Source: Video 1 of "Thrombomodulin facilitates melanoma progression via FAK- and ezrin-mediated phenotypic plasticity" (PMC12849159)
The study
The authors alter the membrane glycoprotein thrombomodulin (TM) in human melanoma cell lines and test adhesion, migration and vascular mimicry, the formation of tube-like networks by tumour cells without endothelial cells.

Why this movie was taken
It compares four versions of A2058 melanoma cells, a line lacking its own TM, after placing them on Matrigel in a tube formation assay. It shows the GFP channel only, on an inverted microscope. Four panels: top left, GFP alone (vector control); bottom left, TMG, full-length TM tagged with GFP; top right, TM3A, GFP-tagged TM with its cytoplasmic ezrin-binding motif mutated (RKK to AAA); bottom right, TM-LeD, GFP-tagged TM without its lectin-like domain. Green is free GFP in the control and marks the TM protein in the other three. Each panel has its own clock (h:min:s.ms), running from 0 to about 1 h 16 min. Scale bars 75 µm, except TM3A, 50 µm.

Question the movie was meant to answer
Does the form of TM a cell carries affect its shape, its contacts with other cells, and where the GFP signal lies during early culture on Matrigel?

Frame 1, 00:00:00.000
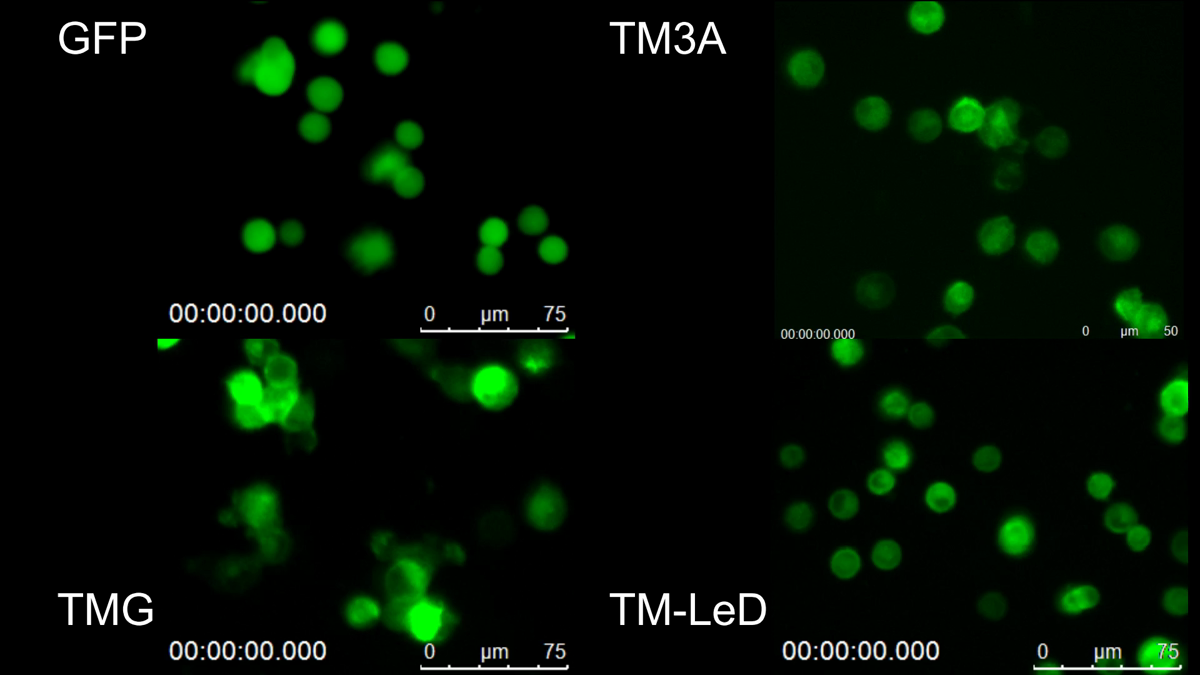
These A2058 melanoma cells are at an early stage on Matrigel, a laminin- and collagen IV-rich gel on which aggressive melanoma cells can spread, link up and form networks. Thrombomodulin spans the plasma membrane. In other work its outer lectin-like domain supports cell-cell adhesion and binds fibronectin, while RKK in its short cytoplasmic tail binds ezrin, which couples it to cortical actin (PMC5356543). Because A2058 lacks its own TM, the four lines test what full-length protein adds and whether each end is needed.

Most control, TM3A and TM-LeD cells are still rounded, as expected before matrix adhesions let actin push out protrusions. Free GFP fills control cells evenly, whereas many TM3A and TM-LeD cells have a brighter rim plus interior signal, consistent with TM at the surface and in internal, probably secretory or endocytic, pools. So neither mutation obviously abolishes delivery to the cell edge.

TMG cells start further on. They gather in clumps, and a lower cell already has two short arms with knobby tips; the matching bright-field recording shows spread and elongated cells from the outset, some with little or no TM-GFP. This fits faster TM-mediated adhesion, but earlier plating, uneven seeding or incomplete dissociation could also explain it. The test is whether contacts now grow or remodel.

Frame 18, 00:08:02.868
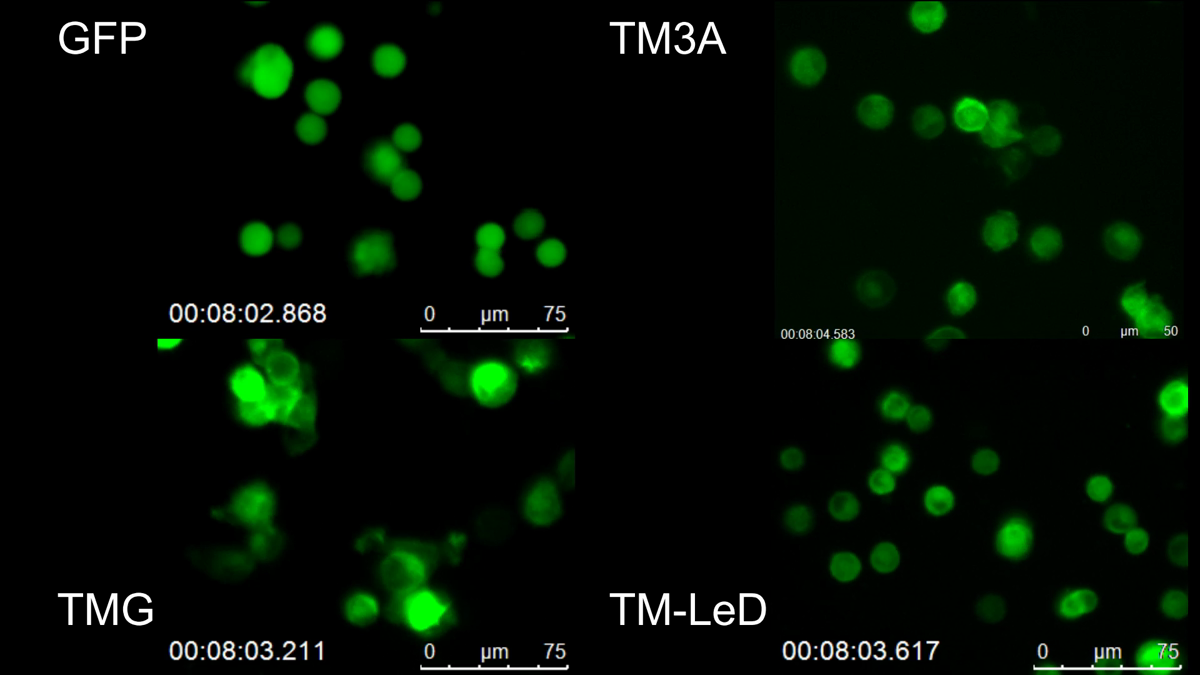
The TMG cells are the most active so far: within eight minutes they rework protrusions they already had. In the lower clump the two existing arms become more distinct at their knobby tips, and in the middle-left group a lobed edge narrows to a point. Actin-driven protrusion gripping the matrix is the likely cause, though blebbing or a shift in focus could contribute to the knobby outlines. The brightest object in the lower clump needs separate reading: in the matching bright-field recording it is a granular, blebbing mass, probably a damaged or dying cell, so its angular outline is not evidence of spreading. The clumps hold together, but no new bridge joins them yet.

TM3A cells are mostly round, yet one in the central group and one in the lower-right pair now show pointed edges. Losing the ezrin-binding motif therefore does not block early protrusion outright. TM-LeD cells stay round, and signal still marks many rims, so the lack of spreading is not simply a lack of protein at the cell edge. Most controls stay round too. One that was irregular from the start looks lobed, and bright-field shows it covered in blebs, as is a second control cell; neither is spreading.

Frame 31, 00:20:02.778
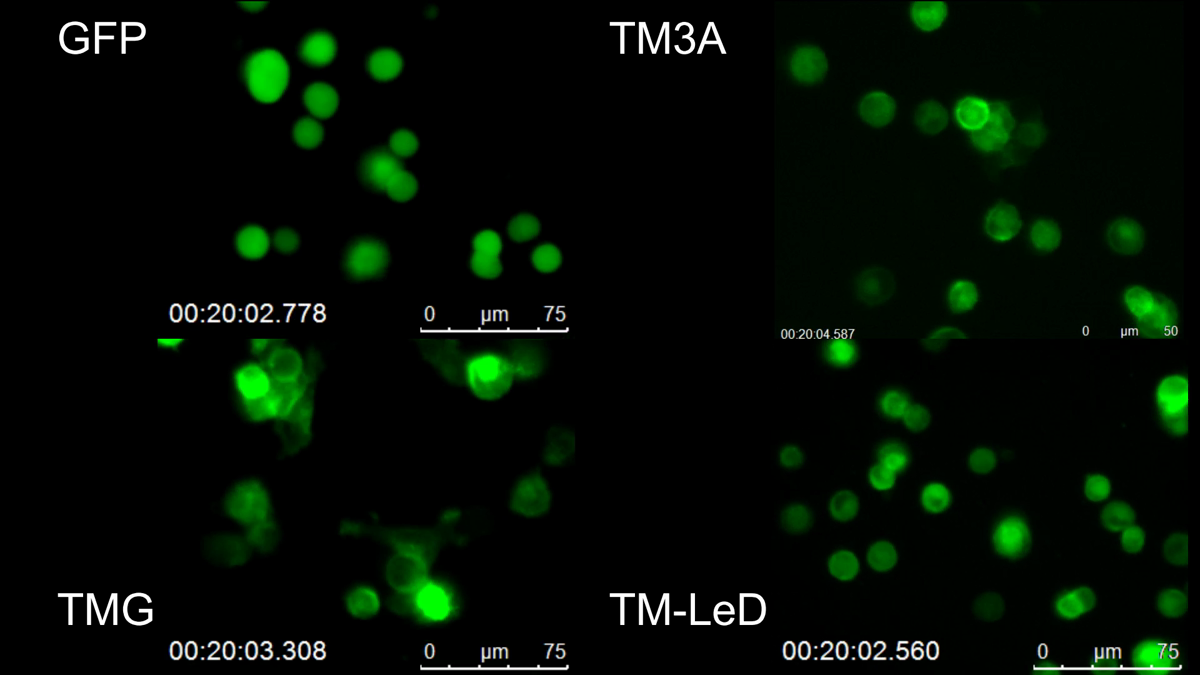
The lower TMG clump is now spreading as well as holding together, and it makes its first new contact. Its left arm lengthens by roughly 10-15 µm relative to the cell body and thins. By 12 minutes the edge between the arms is drawn into a nearly straight sheet that lasts to 20 minutes, as expected if adhesive tips anchor to the gel and actomyosin tension straightens the membrane between them. The right arm's tip reaches a neighbouring cell with very little TM-GFP at 12-16 minutes, and bright-field shows that neighbour changing from round to oval along the contact. So a partner need not carry much TM to be joined. Not every protrusion holds: the middle-left process shrinks. The main clumps remain apart.

TM3A cells lose their earlier points. The central group nevertheless tightens, with a faint cell drawing toward its neighbours.

Contacts also tighten outside the TMG line. One touching TM-LeD pair draws together, its combined length falling from about 34 to 28 µm by 20 minutes, with a bright shared border; a control pair shortens similarly, from about 32 to 27 µm. Neither pair spreads. The lobed control cell looks smoother here, but bright-field shows it still blebbing.

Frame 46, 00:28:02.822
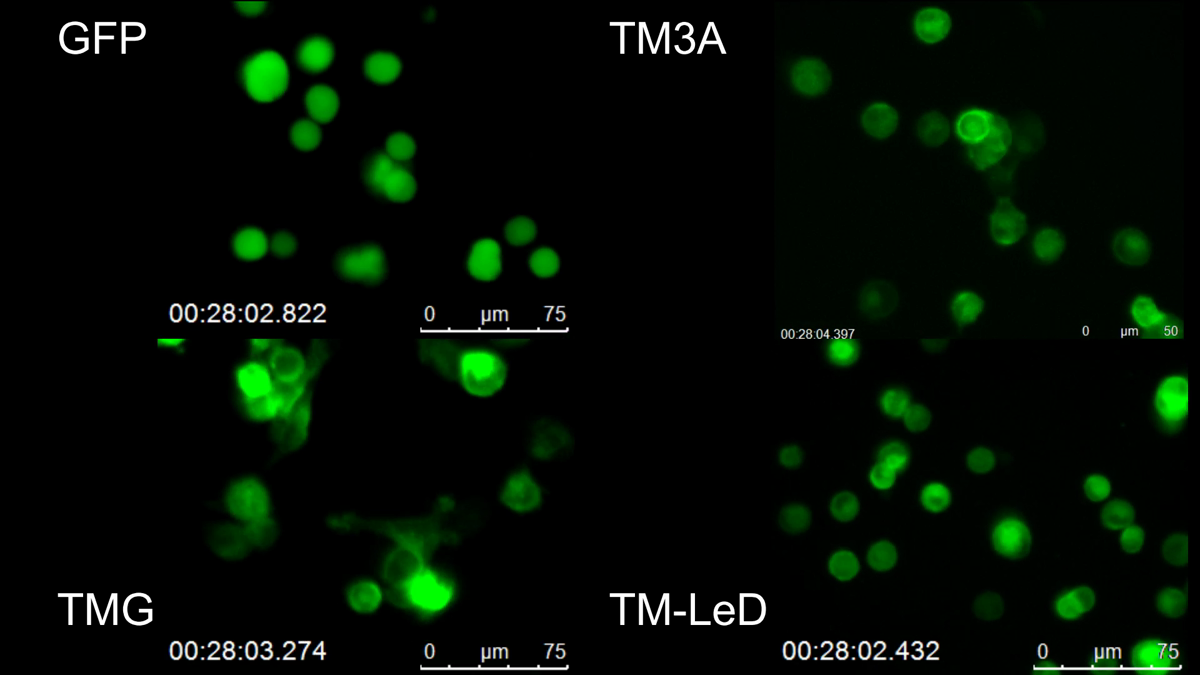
The TMG cells keep extending, and the new growth now includes the upper-left clump, whose lower edge is drawn into a thin, tapering tail by 28 minutes. In the lower clump the left arm reaches slightly farther and keeps its knobby tip. The right-hand cell becomes angular and shifts about 6 µm inward. Its pointed top is not a free protrusion: bright-field shows it drawn out against a spindle-shaped neighbour above that carries no detectable TM-GFP. Persistence of these shapes fits adhesion under actomyosin tension, but the main clumps remain unconnected.

The clearest change in TM3A is between cells: by 24 minutes the cell below the central group has a peak pointing toward it, and faint signal from the group extends into the gap. Bright-field shows a dim cell of the central group meeting this peak by 24-28 minutes, so an early contact forms. Away from the groups, a solitary TM3A cell begins to send out a thin stalk. Both weaken my suggestion that losing ezrin binding makes protrusions hard to stabilise; other linkers or TM-independent adhesions may suffice.

The blebbing control cell collapses into two lobes, and a control pair loses its waist, becoming one smooth oval. TM-LeD cells stay round, and the tightened pair keeps its contact.

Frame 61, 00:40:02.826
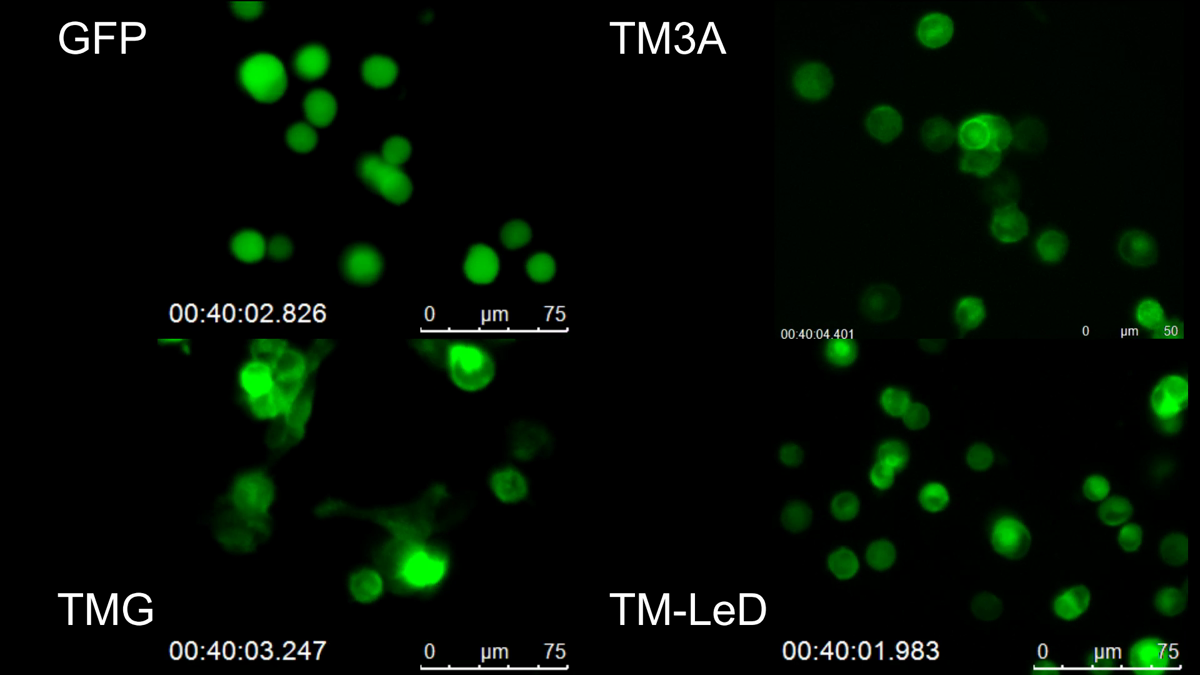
The TMG cells now seem to be pulling as well as extending. In the lower clump the bright body moves about 10 µm toward the outstretched arms, and the outline of its ring-shaped neighbour blurs as the cells compact. Since the bright body is a granular, blebbing mass, it is more likely carried than moving itself. The left arm persists, its knobby tip tapering. This fits actomyosin contraction against anchored tips. The right-hand cells also shift about 6-7 µm inward, more than the drift in the control panel, perhaps because traction is deforming the gel. The upper-left tail nearly reaches the middle-left group, but no junction can be resolved. The angular right-hand cell rounds up again beneath its unlabelled spindle neighbour, which has lengthened past it.

The TM3A peak has shortened by 40 minutes, but the contact has not gone: a dim round cell now fills the gap and touches both the lower cell and the compacting central group, so it is the link. The solitary cell's stalk has lengthened, giving it a pear shape.

The lobed control cell rounds up within four minutes and looks compact and refractile in bright-field, so vigorous blebbing ending in a damaged or dying cell fits at least as well as healthy recovery. The merged control pair stays one oval. TM-LeD cells remain round, although another touching pair compacts, so contact tightening may not strictly need the lectin-like domain.

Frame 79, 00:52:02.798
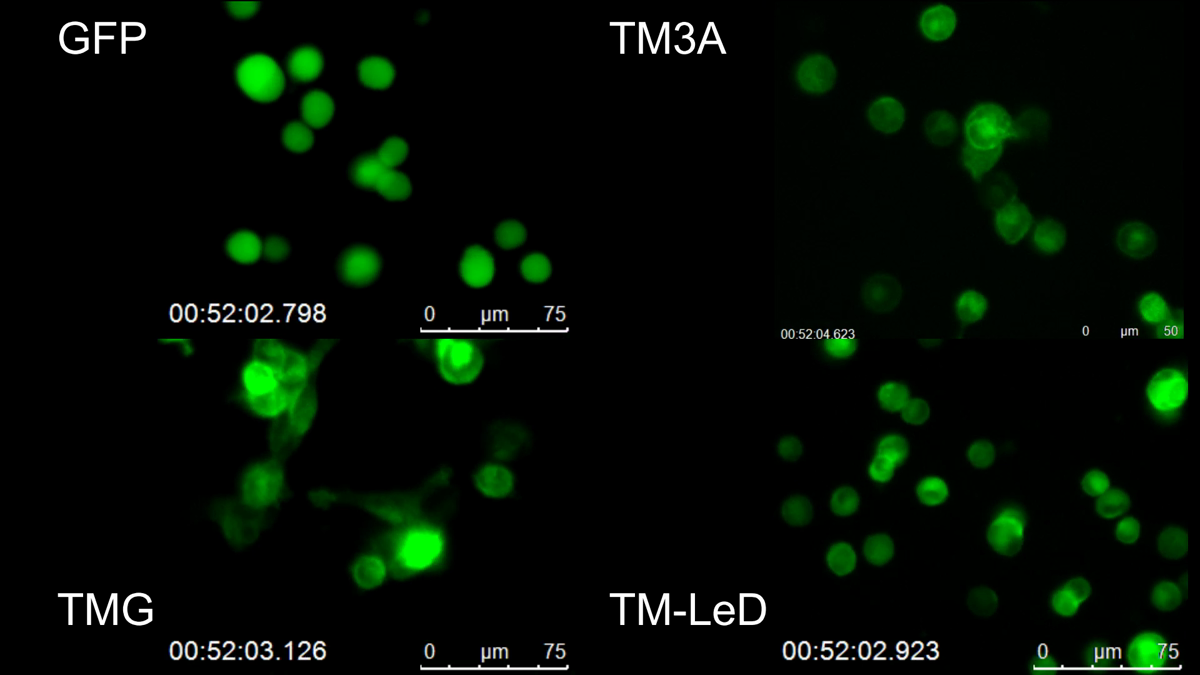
The TMG clumps are beginning to link up. The tail from the upper-left clump meets the top cell of the middle-left group by about 44 minutes, and signal is continuous by 52, while that cell shifts roughly 6 µm toward the tail. Bright-field shows the same join, so overlap at different depths is unlikely. A second link forms on the right, unseen in the TM-GFP signal: the unlabelled spindle extends past the round right-hand cell to the dim cell already joined to the lower clump. In the lower clump both arms persist and the bright body advances another 10 µm or so toward them. Round cells at the right and bottom also move inward by about 7-9 µm, against about 2 µm of control drift. Bright-field shows these round cells touching spread neighbours, so they are probably towed through contacts as well as through the gel.

TM3A cells also remodel: the central group sends out a short point, its lower cell tapers into the gap, and the cells below become angular and draw closer. The ezrin motif therefore seems dispensable for limited shape change.

Control cells remain rounded, and their merged pair stays a single oval, as if coalesced or one cell had settled over the other. TM-LeD cells build no bridges; one compact pair resolves into two outlines, while the pair that tightened early stays tight.

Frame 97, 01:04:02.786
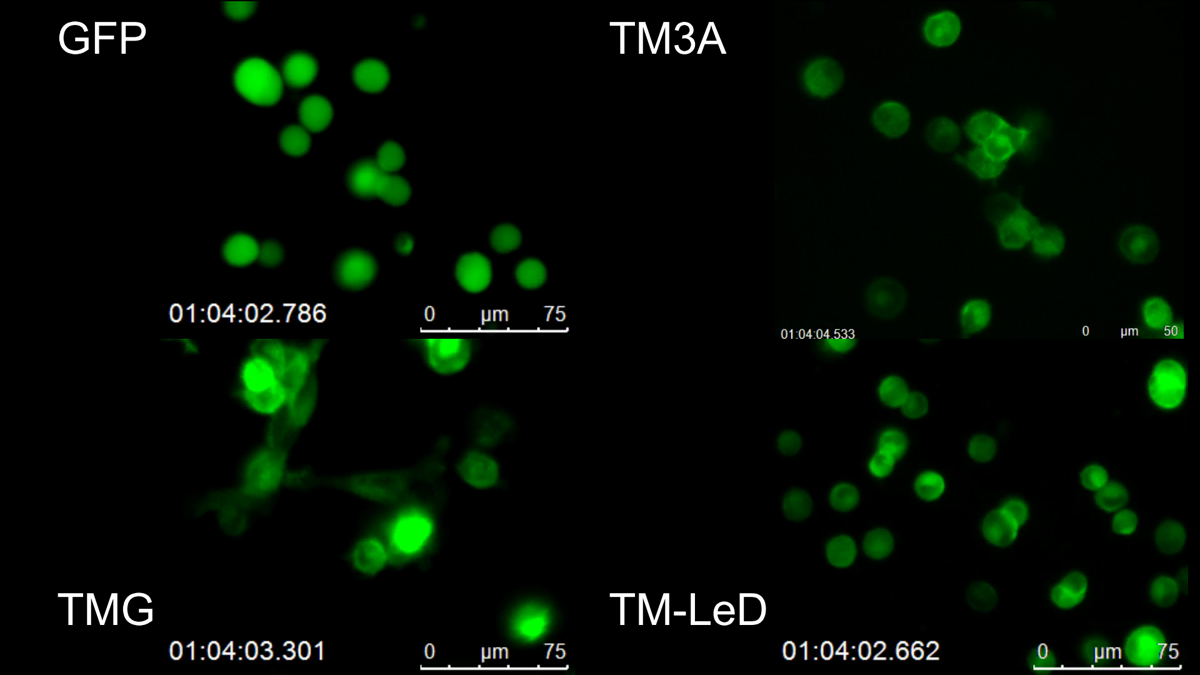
The TMG cells now join into a branched chain. The left arm of the lower clump crosses the last gap, its knobby tip advancing about 12 µm, while the middle-left cell puts out a short point toward it; the two abut by 60-64 minutes. The bridge from the upper-left clump persists. Bright-field shows the right arm meeting the unlabelled spindle over the same period, so the chain runs on to the right as well. The upper-left clump barely moves, while the middle-left cell, bright body and right-hand cell shift roughly 6-10 µm toward it. Simple stage drift would move everything together, so probably actomyosin pulls through the chain and gel. The right-hand cell also becomes pointed, then polygonal. A blurred bright cell appears abruptly at the lower right, probably drifting in.

TM3A cells show the opposite: the link between the two groups breaks. The dim gap cell leaves the central group and stays with the lower one, opening a clear gap by 60 minutes, while each group packs more tightly, with bright shared borders and short points. Contacts thus form without the ezrin motif, but this one does not hold.

Controls stay rounded. TM-LeD cells also build no bridges. One large cell now shows two outlines sharing a bright border; bright-field showed a single body with a round inclusion before, so a large bleb or an internalised cell emerging fits better than a pair coming apart.

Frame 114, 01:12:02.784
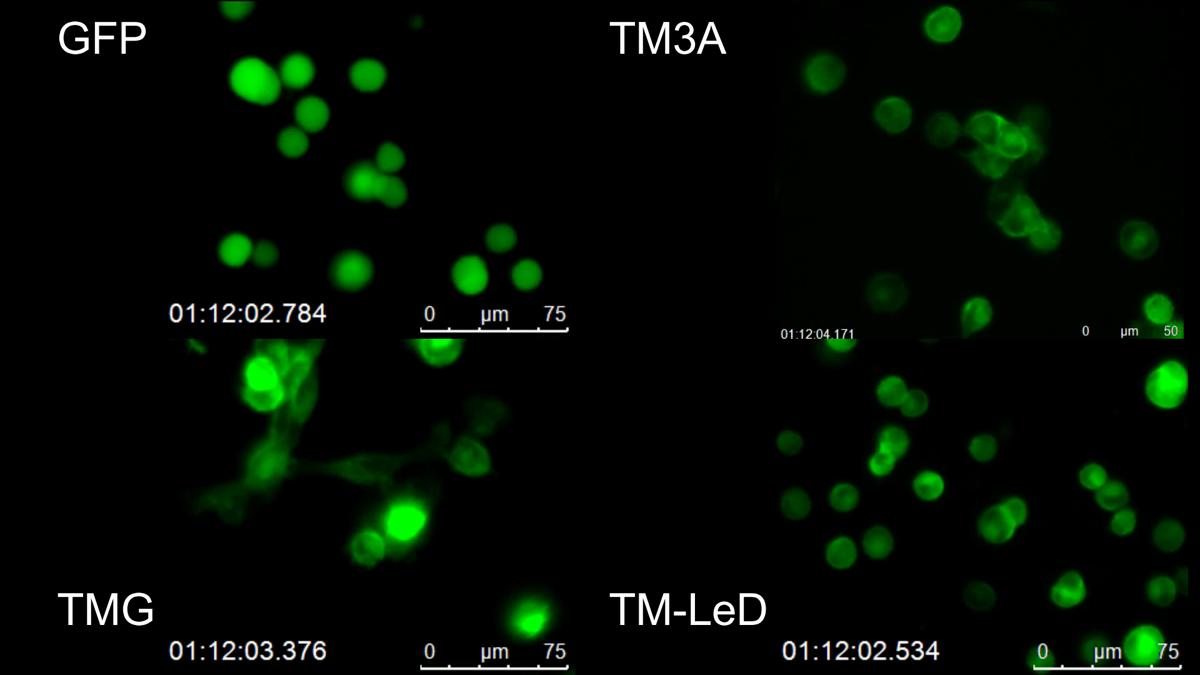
The TMG chain now looks load-bearing. Where the knobby tip met the middle-left cell, a thin, nearly straight strand persists through 72 minutes, and the cell behind it sharpens into a spindle whose unlabelled centre is probably its nucleus. The two arms therefore seem to belong to this dimmer spindle cell rather than to the bright body, refining my earlier account. The spindle, the right-hand cell and the bright body move about 6-8 µm toward the upper-left clump, while the clump stays put. That fits actomyosin shortening under tension. The spindle's right arm passes beside the right-hand cell, and bright-field shows it joined to the unlabelled spindle beyond, so the strand is held at both ends.

In TM3A the separated groups approach again. The lower group elongates and moves about 4 µm closer to the central group beyond panel drift, and faint signal re-enters the gap by 68 minutes, where bright-field shows a dim cell of the central group stretching across. Attraction between groups thus survives the ezrin-motif mutation, but remains slower and without a long bridge.

Controls stay round. TM-LeD cells do too; one pair compacts again into nearly a single outline, while the pair that tightened in the first 20 minutes is still tight, so cells without the lectin-like domain can keep contacts even though they do not spread.

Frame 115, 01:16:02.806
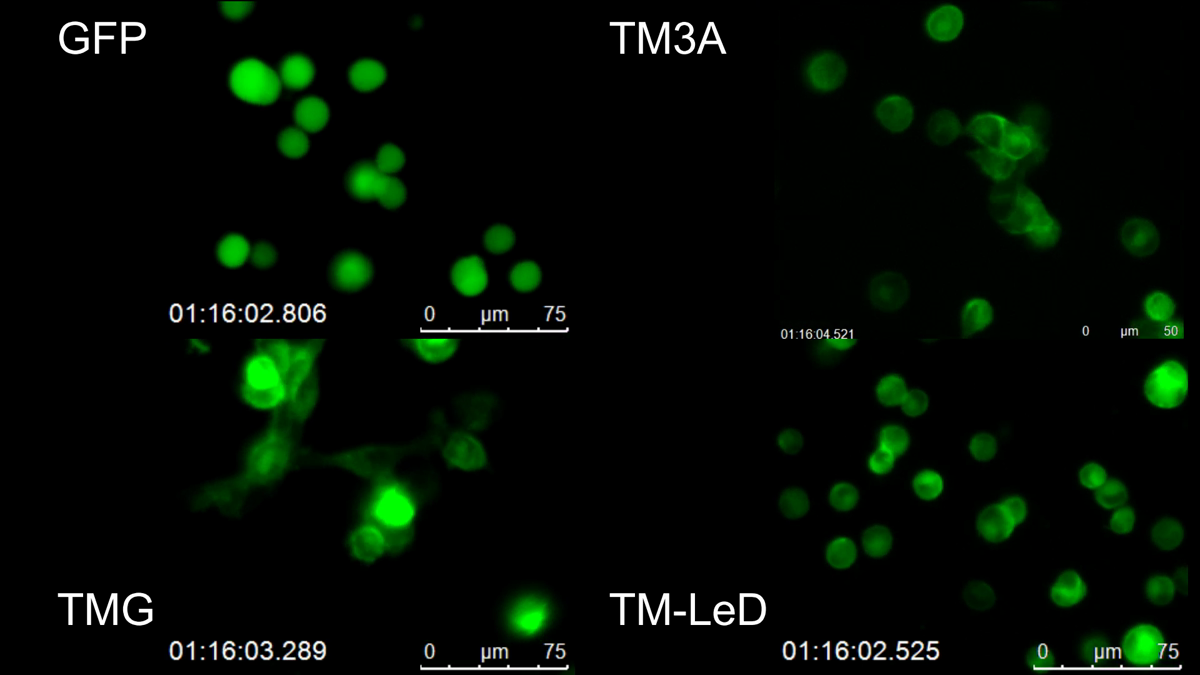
The TMG chain keeps drawing cells in, and the bright body makes the largest move. It travels about 9 µm in four minutes, pressing against the spindle, whose lower side broadens toward it to form a triangular, three-way junction. Its round neighbour moves only about 3-4 µm, and the upper-left clump barely moves, so stage drift cannot explain this. The bright body is the granular, blebbing mass, and bright-field shows a spread, dark cell between it and the spindle; probably that cell hauls it in under actomyosin tension. The strand holds as the spindle and right-hand cell shift about 4-5 µm toward the clump.

TM3A cells close the gap between groups: TM-GFP outlines nearly touch, bright-field shows a stretched cell from the central group reaching the lower one, and the lower group merges into a smoother elongated mass. Contact thus re-forms without the ezrin motif, but no long strand does.

Controls stay rounded apart from a small bump on the merged pair, and TM-LeD cells stay round, with their tightened pairs intact. In these single fields, spreading and extended bridges appear with full-length TM, while close contacts occur in every line, including control and TM-LeD. TMG's head start, and bridging cells with little or no TM-GFP, remain confounders.

